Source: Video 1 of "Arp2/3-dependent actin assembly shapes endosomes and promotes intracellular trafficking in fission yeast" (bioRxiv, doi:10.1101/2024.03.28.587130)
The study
The authors use live imaging and correlative light-electron tomography in the fission yeast Schizosaccharomyces pombe to ask whether the Arp2/3 complex, which nucleates branched actin networks, has a role at endosomes beyond its known role in endocytosis at the plasma membrane.

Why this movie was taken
It follows one field of living cells before, during and after treatment with CK666, an Arp2/3 inhibitor (500 µM in the methods). Cells express GFP-Syb1 (green), a SNARE that cycles between plasma membrane and early endosomes and is used as the endosomal marker, and mCherry-D4H (magenta), a biosensor for sterol-rich membranes. Three panels show the same field: green left, magenta middle, merge right. Airyscan confocal imaging. Cells were imaged for 5 min untreated, then 60 min in CK666 (clock restarts at 0), then after washout with fresh medium (labelled Recovery, clock restarts at 0; last frame 21.92 min). Imaging was paused for drug addition and washout. Frame interval is not stated. Scale bar 3 µm.

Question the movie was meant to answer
Does blocking Arp2/3, and then removing the block, affect the shape of the GFP-Syb1 structures or the distribution of either label, and if so, when?

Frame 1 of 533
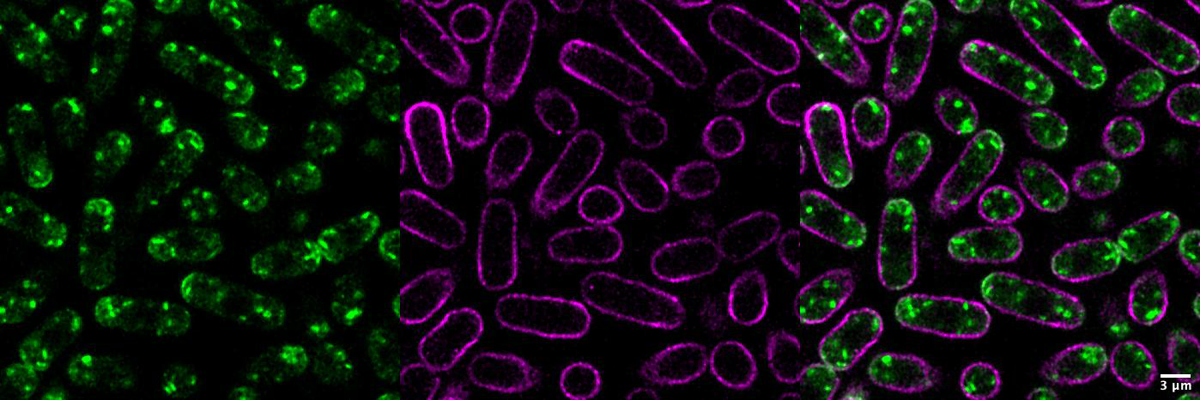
These fission yeast cells are running a membrane recycling loop. Syb1, a v-SNARE, rides secretory vesicles to the plasma membrane, helps them fuse, and is then retrieved by endocytosis to early endosomes for reuse. In fission yeast, Arp2/3 builds the branched actin patches that pull endocytic vesicles inward against turgor, mostly at growing tips and division sites. CK666 will block that nucleation, testing whether Syb1 retrieval fails and whether endosomes also need branched actin. D4H, expressed in the cytosol, binds sterol-rich inner leaflets, so it reports where accessible sterol resides.

Before the drug, the loop looks to be in balance. GFP-Syb1 sits mainly in scattered internal endosomes, some compact and others drawn out into short rods, with a weaker rim at some cell ends, as expected if it is delivered there and promptly retrieved. Where two cells abut end to end, probably sisters just separated, Syb1 crowds both facing ends, suggesting trafficking still focused on the former division site. D4H outlines the plasma membrane, often more strongly along the sides than at Syb1-rich ends, and barely marks internal membranes, so most Syb1 endosomes expose little sterol to the sensor. D4H level varies between cells, probably through expression, so each cell is best compared with itself.

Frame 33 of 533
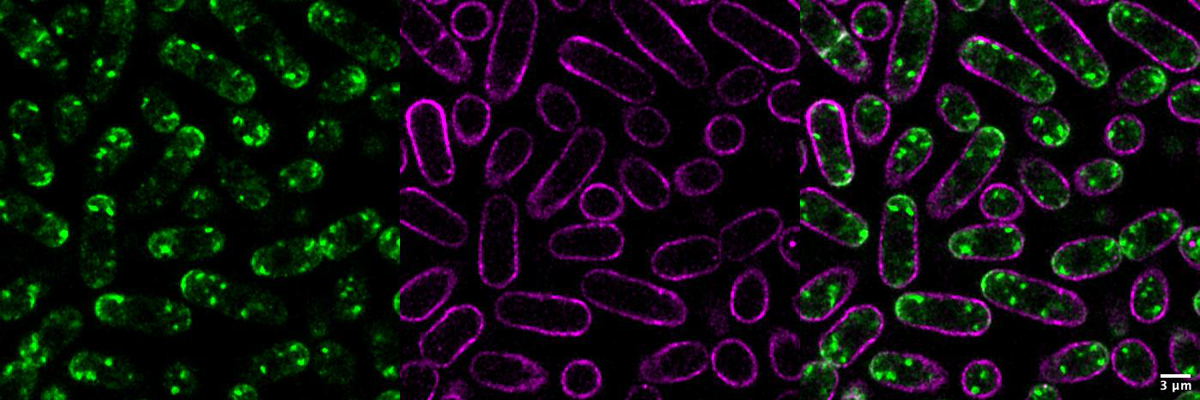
The recycling loop keeps turning over without a net shift in either label, and elongated endosomes are a steady part of it. Throughout the untreated period about a third of the internal Syb1 structures are at least 1.6 times longer than wide, and their typical length is about 0.7 µm. Individual rods bend, regroup or leave focus between frames, but new ones replace them, so the population keeps its shape. This fits tubular endosomes, although closely spaced puncta could contribute at this resolution. In one upright cell a row of puncta along the side appears and is gone by the current frame, through transport, remodelling or movement out of the optical section. The Syb1 cap stays biased to one end of several cells, so delivery there continues to offset retrieval, probably because these cells grow mainly from that end.

One cell near the field's edge is dividing: Syb1 and D4H now mark a clearer band across its middle, consistent with vesicles adding sterol-bearing membrane to the division furrow. Elsewhere D4H stays on the plasma membrane, with only rare, fleeting internal dots.

If frames are evenly spaced, this is close to drug addition, but no label shows the phase; no CK666 response is evident.

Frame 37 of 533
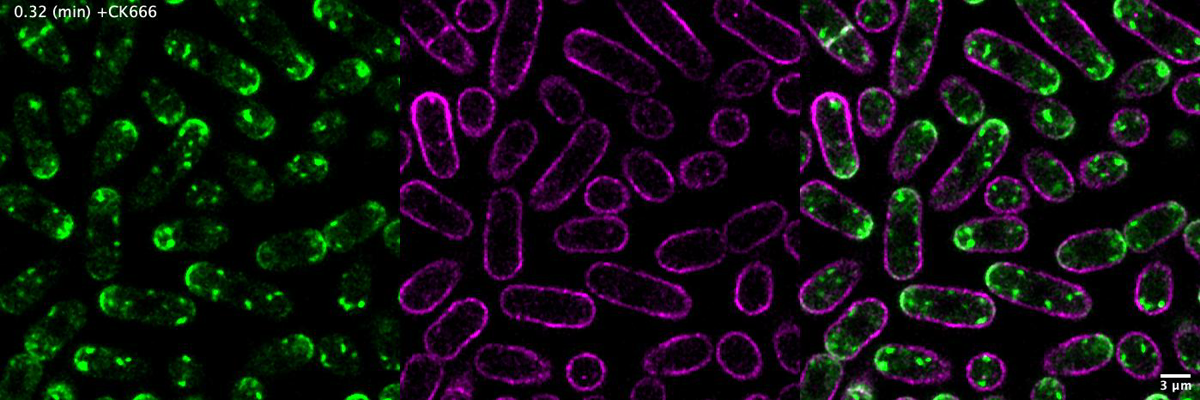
Retrieval of Syb1 from the plasma membrane is probably already slowing while delivery continues. The clock reads 0.32 min in CK666, so the previous frame was untreated baseline; because imaging paused for drug addition, actual exposure may be longer. GFP-Syb1 now lines several cell ends as a more continuous rim, clearest at the tips of elongated cells and where the two presumed sisters meet. That fits loss of branched actin stalling endocytosis where secretion is concentrated. Many Syb1 endosomes remain inside, some as large bright spots near the tips. About a third are still elongated, as before the drug, so endosome shape has not yet responded. The brief GFP dropout at the clock's restart was a focus mismatch, and some of the rim change could also reflect refocusing.

D4H still outlines the plasma membrane at its earlier level, without clear endosomal recruitment. Earlier work reported that Arp2/3 inhibition moves accessible sterol to endosomes (PMC7265315); that shift is not evident here yet.

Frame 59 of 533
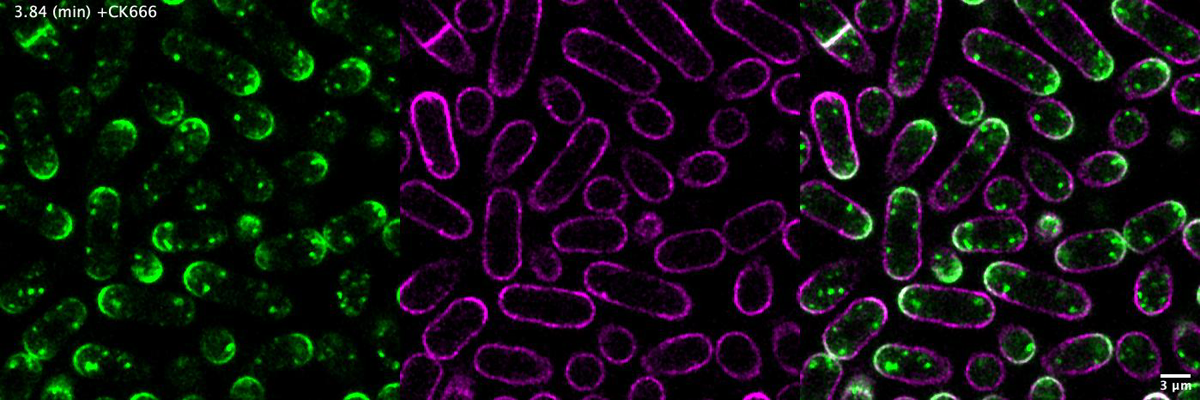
The cells are answering the loss of branched actin in three places within four minutes. First, Syb1 is being trapped at the plasma membrane: GFP-Syb1 builds into smooth, continuous caps at the growing ends while the sides stay largely bare, and the dividing cell's septum becomes a sharp Syb1 line. Vesicles apparently still fuse there, but too little Syb1 is pulled back in. The continuing build-up makes refocusing an unlikely main cause.

Second, the Syb1 endosomes round up. About a third were still elongated until roughly 2 min, but only about a fifth are by 3.84 min, and their typical length falls from about 0.7 to 0.6 µm. This could mean that branched actin normally helps stretch endosomal membrane, or that endosomes deprived of returning membrane shrink into compact remnants; the movie cannot separate these.

Third, D4H rises where Syb1 collects. At 0.32 min capped ends and sides carried similar D4H; by 3.84 min the ends carry nearly twice as much and the septum has brightened. Earlier work also saw a transient polar enrichment after CK666 (PMC7265315). It may reflect sterol-bearing membrane delivered faster than it is removed. Internal D4H dots remain rare, so rounding precedes sterol arrival at endosomes. The new round profiles are cells drifting into focus.

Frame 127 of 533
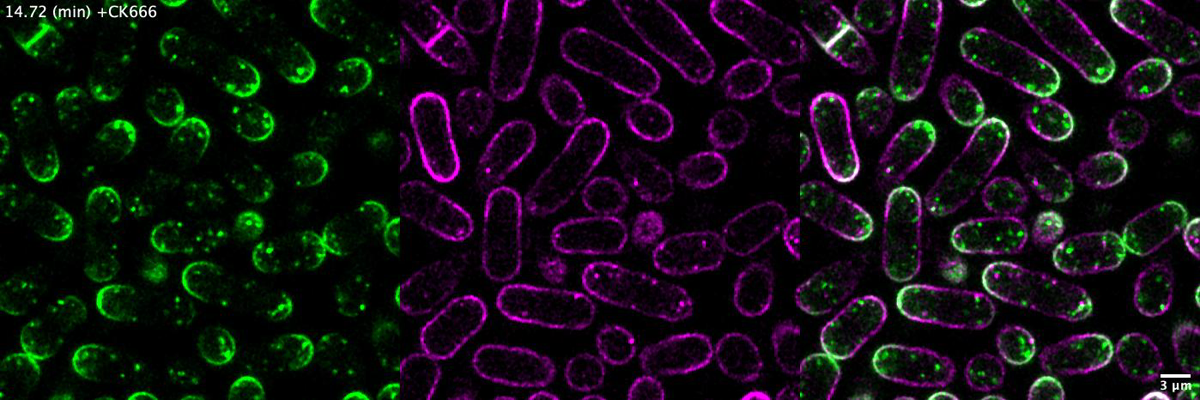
Syb1 endosomes have become small and round well before they collect sterol. Only about a sixth of the internal Syb1 structures are still elongated, half the untreated share. Their typical length has dropped to about 0.55 µm, near the size of an unresolved dot, and there are roughly a quarter fewer of them. Dimmer and brighter puncta change alike, so fading alone does not explain it. Puncta still appear and regroup, and occasional rods remain, including beneath caps.

Trapping continues. The caps reached the top of the display range within minutes, so their centres cannot show further gain, but Syb1 along the cell edge keeps rising and tapers farther along some sides. Syb1 that is no longer recaptured near the tip probably diffuses sideways. The dividing cell's septum keeps its Syb1 line without visible separation.

D4H at the capped ends climbs until about 10.5 min, when it is more than twice the level on the sides, then starts to fall. From about 13 min more D4H dots appear on or just inside the membrane in several cells. This may be the start of the Ltc1-dependent sterol transfer to endosomes reported after Arp2/3 inhibition (PMC7265315), drawing first on the sterol-rich ends.

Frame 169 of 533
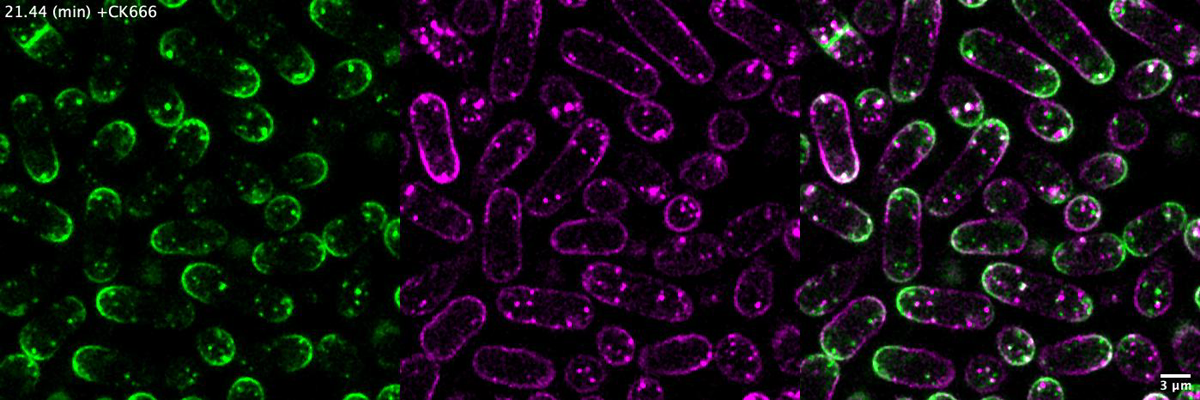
Accessible sterol is now leaving the plasma membrane for internal compartments, a slower response to CK666 that follows Syb1 trapping and endosome rounding by more than ten minutes. Between about 16 and 21 min, D4H dots multiply and brighten inside many cells while their outlines become fainter and grainier, most of all at the Syb1-capped ends, where sterol had built up earlier. The dividing cell shows this too: D4H fades from the septum as puncta gather nearby, yet Syb1 keeps marking the septum. The two labels are therefore separating, which argues against bulk internalisation of membrane. It fits earlier evidence that this movement needs Ltc1 and continues when endocytosis is disabled (PMC7265315).

Most D4H puncta, about 70%, coincide with a Syb1 punctum, clearly more than the roughly 40% expected by chance, so much of the sterol is reaching the already rounded endosomes. The rest carry little visible Syb1; these could be endosomes depleted of Syb1 or other compartments. The timing varies: a few cells still show few dots, and the strongest D4H expressor keeps a bright outline.

Syb1 caps persist, and the internal Syb1 puncta stay small and round.

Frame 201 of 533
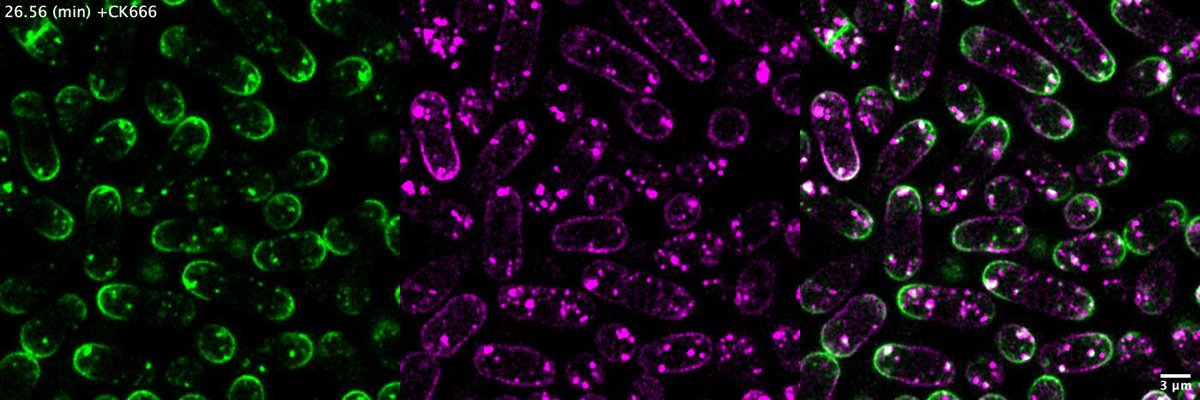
Sterol transfer to internal membranes is accelerating and has become widespread, while Syb1 stays trapped. D4H dots were scattered at 21.44 min; by 26.56 min many cells hold larger, brighter groups of them, and their outlines have thinned to a broken, grainy line. The strongest D4H expressor, which had held out, now gains bright internal dots as its outline dims, so high sensor level delayed or masked the shift rather than preventing it. A few cells keep a nearly intact outline, so the response remains staggered.

The destination is clearer too: beneath several Syb1 caps, bright Syb1 spots now coincide with D4H, strengthening the case for sterol reaching endosomes. Dots away from the tips often still lack visible Syb1. Individual groups form and disperse within a minute or so, so these compartments move or pass through focus. The larger spots could be clustered or swollen endosomes; light microscopy cannot separate these. Caps and septum retain Syb1, so retrieval shows no sign of resuming.

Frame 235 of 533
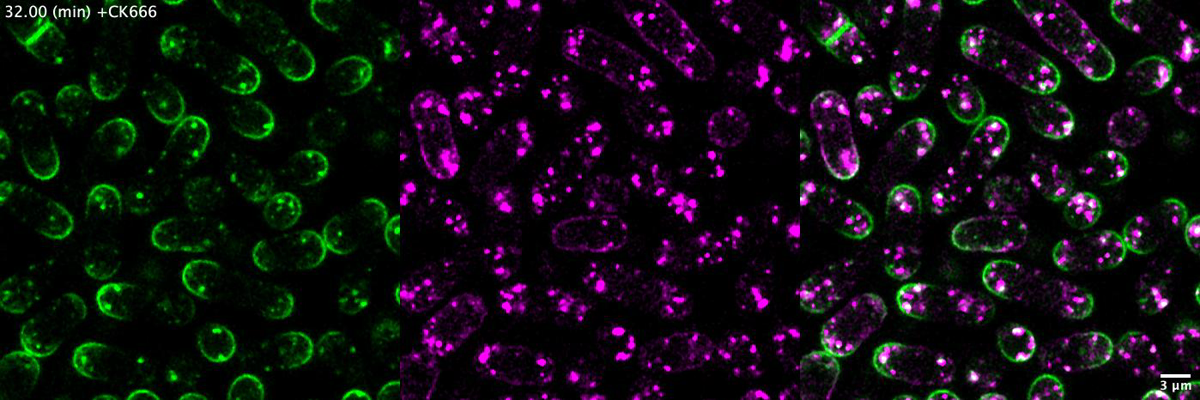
The cells are now moving most of the sterol that D4H can detect off the plasma membrane, and many do so quickly once they start. Several cells that kept a thin D4H outline at 26.56 min lose nearly all of it within two to five minutes, while their internal D4H spots brighten and merge into groups, often near an end. This reciprocal change within single cells argues against bleaching, though D4H reports accessible sterol and some may be masked rather than moved.

Two elongated cells lag. A shorter one among the central cells and a longer one near the field's edge still keep dimming outlines and mostly small dots, although Syb1 lines both. Trapping Syb1 is therefore not enough to trigger an immediate sterol shift, in line with endocytosis mutants, which keep D4H at the surface (PMC7265315).

Syb1 caps and the septum line persist. The remaining internal Syb1 spots are fewer than before the drug, still mostly rounded and smaller than the untreated endosomes, and the brightest often overlap D4H. The D4H groups do grow, but since the Syb1 spots within them do not exceed their untreated size, gathering is likelier than swelling.

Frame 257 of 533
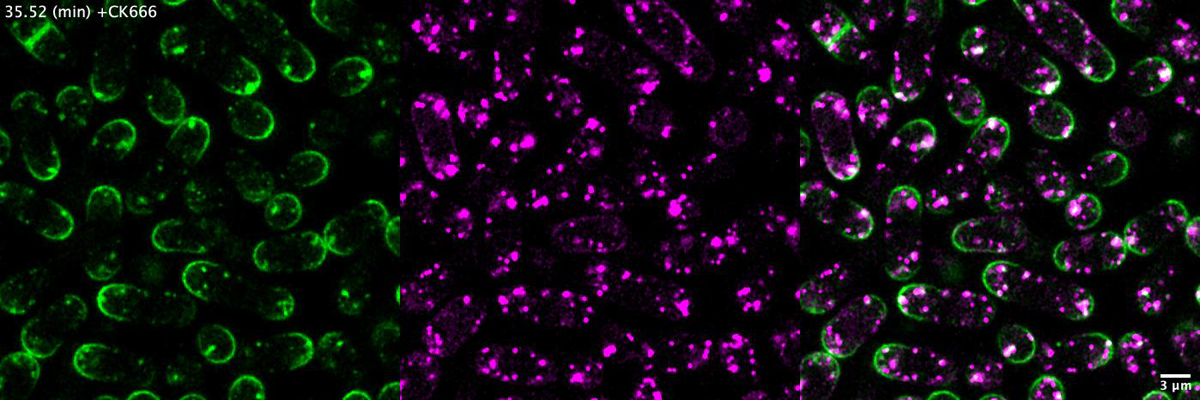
The cells seem to be nearing a new sterol distribution, with most detectable D4H already internal and the last outlines still fading. The shorter laggard loses its outline gradually between 32.00 and 35.52 min, while gaining only a few small internal dots. Its slow change could reflect weaker transfer or low sensor level. The longer laggard keeps a thin outline, and the strongest D4H expressor dims at its surface but keeps bright groups near its ends.

Elsewhere, D4H groups break into chains of separate dots and regroup within a minute or so. At least some large spots are therefore probably clusters of mobile compartments rather than single swollen ones, though movement through focus contributes.

Syb1 caps and the septum persist, so retrieval remains blocked. Beneath some caps, bright Syb1 patches overlap D4H, and a few look elongated at the end. Most internal Syb1 spots, however, remain round, so the earlier loss of elongated endosomes has not been reversed.

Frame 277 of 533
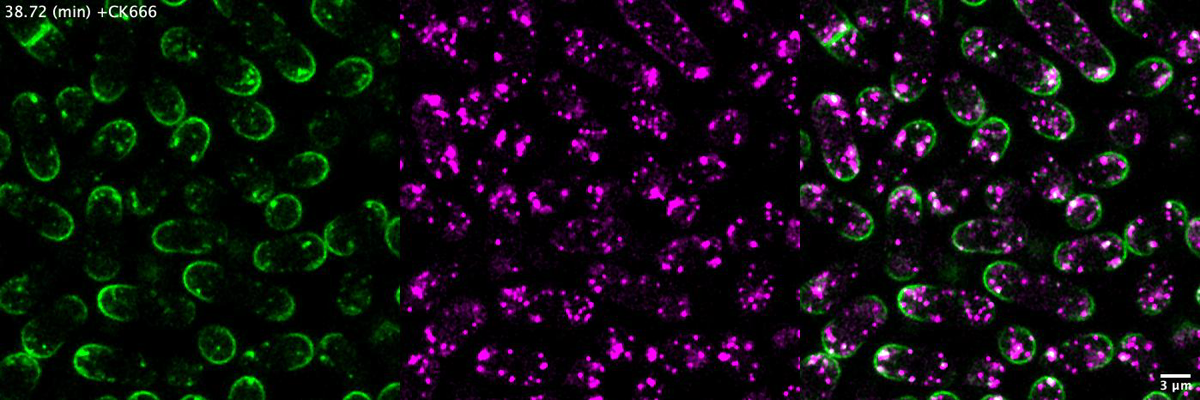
The cells have largely reached the new sterol distribution: D4H is now almost entirely internal, and what continues is movement of the compartments that hold it. The strongest D4H expressor loses most of its remaining outline by 38.72 min while keeping bright groups near its ends. The shorter laggard's outline also gives way to faint, grainy internal signal with few bright dots, perhaps sensor on many small membranes or unbound in the cytosol. The longer laggard near the field's edge is the exception and still shows a thin outline.

In one cell, a large D4H clump splits within about a minute into separate dots, then regroups into two patches. This strengthens the view that many large spots are clusters. Such mobility apparently does not need Arp2/3; in fission yeast, blocking it frees actin for formin-built cables, which could carry or gather endosomes, though diffusion and focus also contribute.

Syb1 caps and the septum persist. The bright subcortical Syb1 patches flare into short rods around 36.6–37.1 min, then weaken; most other Syb1 spots stay rounded, so elongated endosomes have not been re-established.

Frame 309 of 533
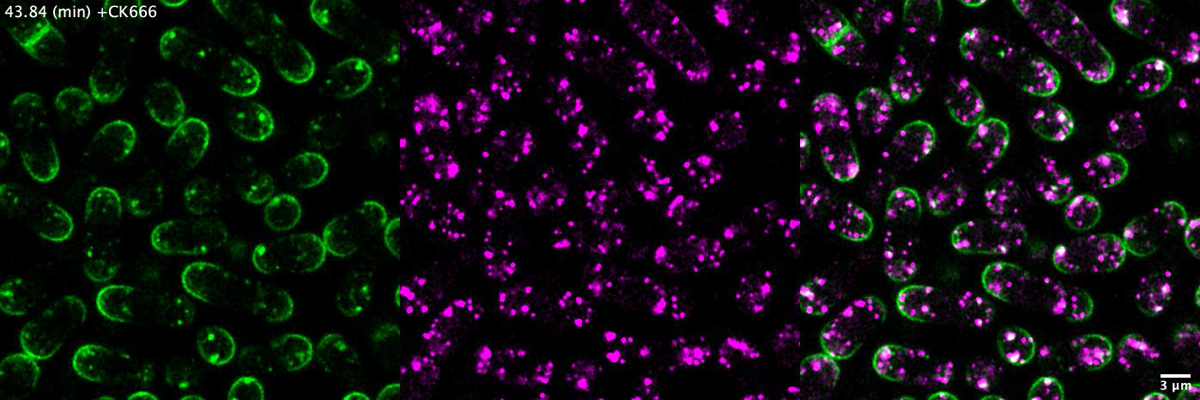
The sterol shift is close to complete, and its main remaining progress is in the shorter laggard. That cell held only faint, grainy D4H signal at 38.72 min, but from about 42 min it shows a handful of distinct, brighter spots that are still present at 43.84 min. The sensor has therefore probably passed from weakly labelled membranes or the cytosol onto sterol-enriched compartments, although a focus change could sharpen the effect. This suggests that transfer in this cell was delayed rather than absent. The longer laggard near the field's edge still keeps a thin, broken outline with dots inside, while the strongest D4H expressor keeps only traces of one.

Elsewhere, D4H compartments keep splitting and regrouping with little net change, so their mobility persists after more than 40 minutes of Arp2/3 inhibition. Syb1 still lines the cell ends and the septum, giving no sign of restored retrieval. Its internal spots still overlap D4H and remain mostly rounded and smaller than the untreated endosomes, so clustering remains likelier than enlargement as the source of the large D4H spots.

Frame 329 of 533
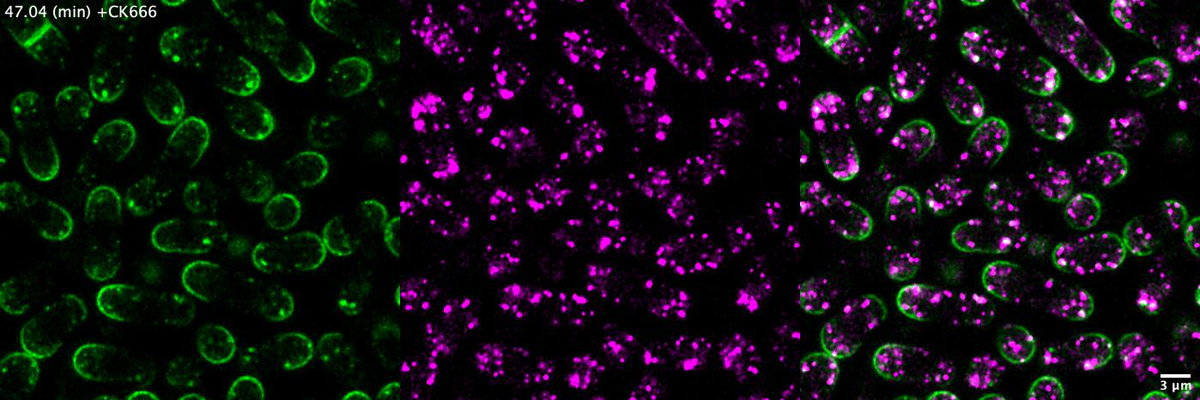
The cells are holding the Arp2/3-blocked state. Syb1 still lines the tips and septum, and D4H remains mostly internal, so neither retrieval nor surface sterol shows recovery at 47 min. Probably the accessible sterol pool has largely redistributed, leaving mainly movement of the compartments that carry it.

D4H dots keep rearranging within cells. In one cell a row of them forms a line around 45 min and breaks into separate dots by about 45.5 min. In another they lie for a time around the cell periphery. This is more consistent with mobile, clustering compartments than with stable tubules, though focus contributes. Syb1 behaves similarly: a short rod appears beneath one cap near 45 min but does not last.

The two laggards have now parted. The shorter one has caught up, with no outline and several large, bright internal groups. The longer one near the field's edge keeps a thin, broken D4H outline with mostly small dots, so some accessible sterol probably remains at its surface.

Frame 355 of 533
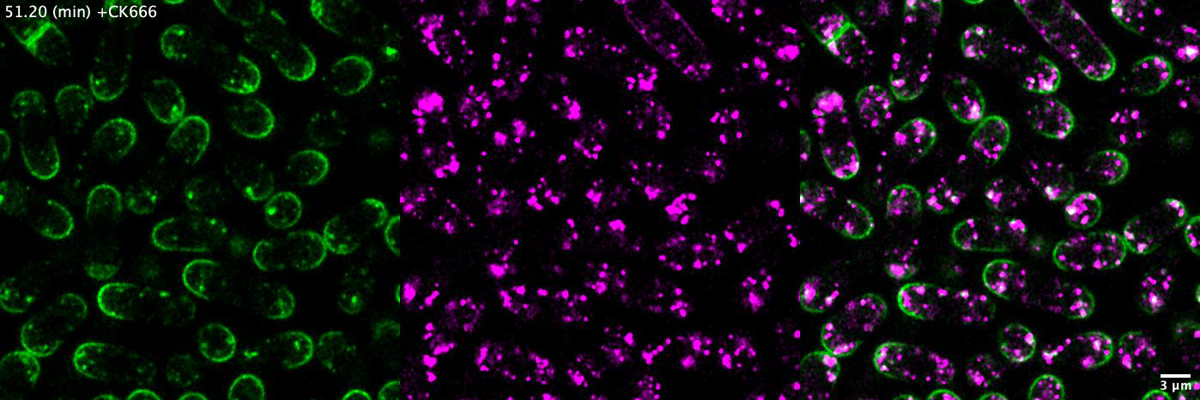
The cells hold the Arp2/3-blocked steady state: Syb1 still lines the tips and the dividing cell's septum, and most detectable D4H stays internal. With no further net shift, the sterol-bearing compartments mainly rearrange. In one small, round cell, scattered D4H spots gather by about 49 min into a bright, lobed group that is still present at 51.20 min and partly overlaps internal Syb1. Separate lobes within it favour clustered endosomes over one swollen compartment, though focus may contribute and the resolution cannot exclude enlargement. A neighbouring cell's D4H spots repeatedly loosen and return to an arc near the cell periphery, so some compartments are probably confined to the cortical cytoplasm rather than put back into the plasma membrane.

Bright Syb1 patches beneath a few caps again look briefly extended, without a sustained tubule. The longer laggard keeps its thin, broken D4H outline, which suggests incomplete transfer there; the shorter one remains fully shifted.

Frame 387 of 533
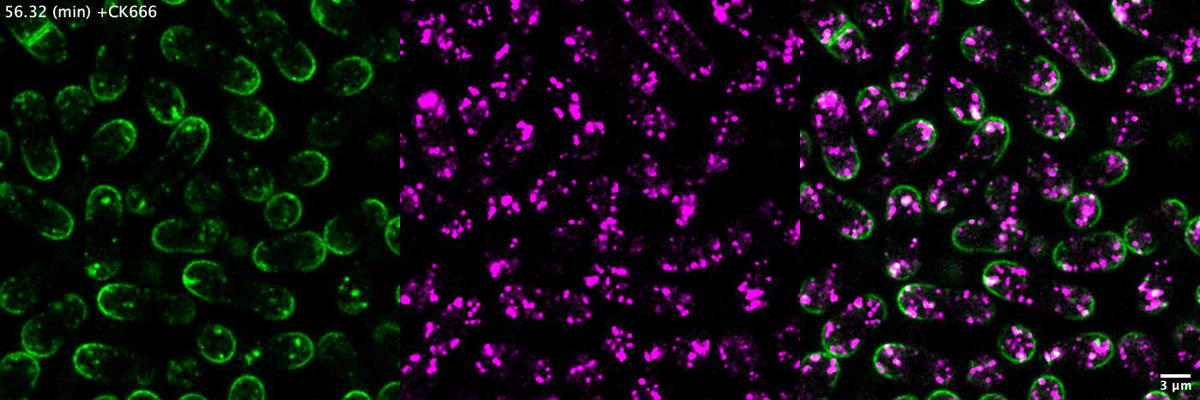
The cells still show no escape from the Arp2/3 block after 56 min: Syb1 lines their tips and the septum, and most detectable D4H stays internal. Without branched actin, they apparently find no alternative route that restores Syb1 retrieval or surface sterol on this timescale.

The small internal Syb1 pool is often concentrated in a few bright spots per cell. One upright cell, with little distinct internal Syb1 at 51.20 min, shows a bright spot beneath its cap by 56.32 min, partly overlapping D4H; others show similar spots from about 54 min. The Syb1 spots are less uniformly round than at 10 min of treatment, with rather over a quarter now elongated, but they remain smaller and fewer than before the drug. Neighbouring compartments coming into contact could explain this without renewed tubule formation.

D4H clumps keep loosening into dots, arcs and short rows before regrouping, but the small round cell's lobed group instead draws in toward a compact central mass from about 54 min, so gathering can outlast dispersal. The longer laggard still keeps its thin, broken D4H outline, consistent with incomplete transfer.

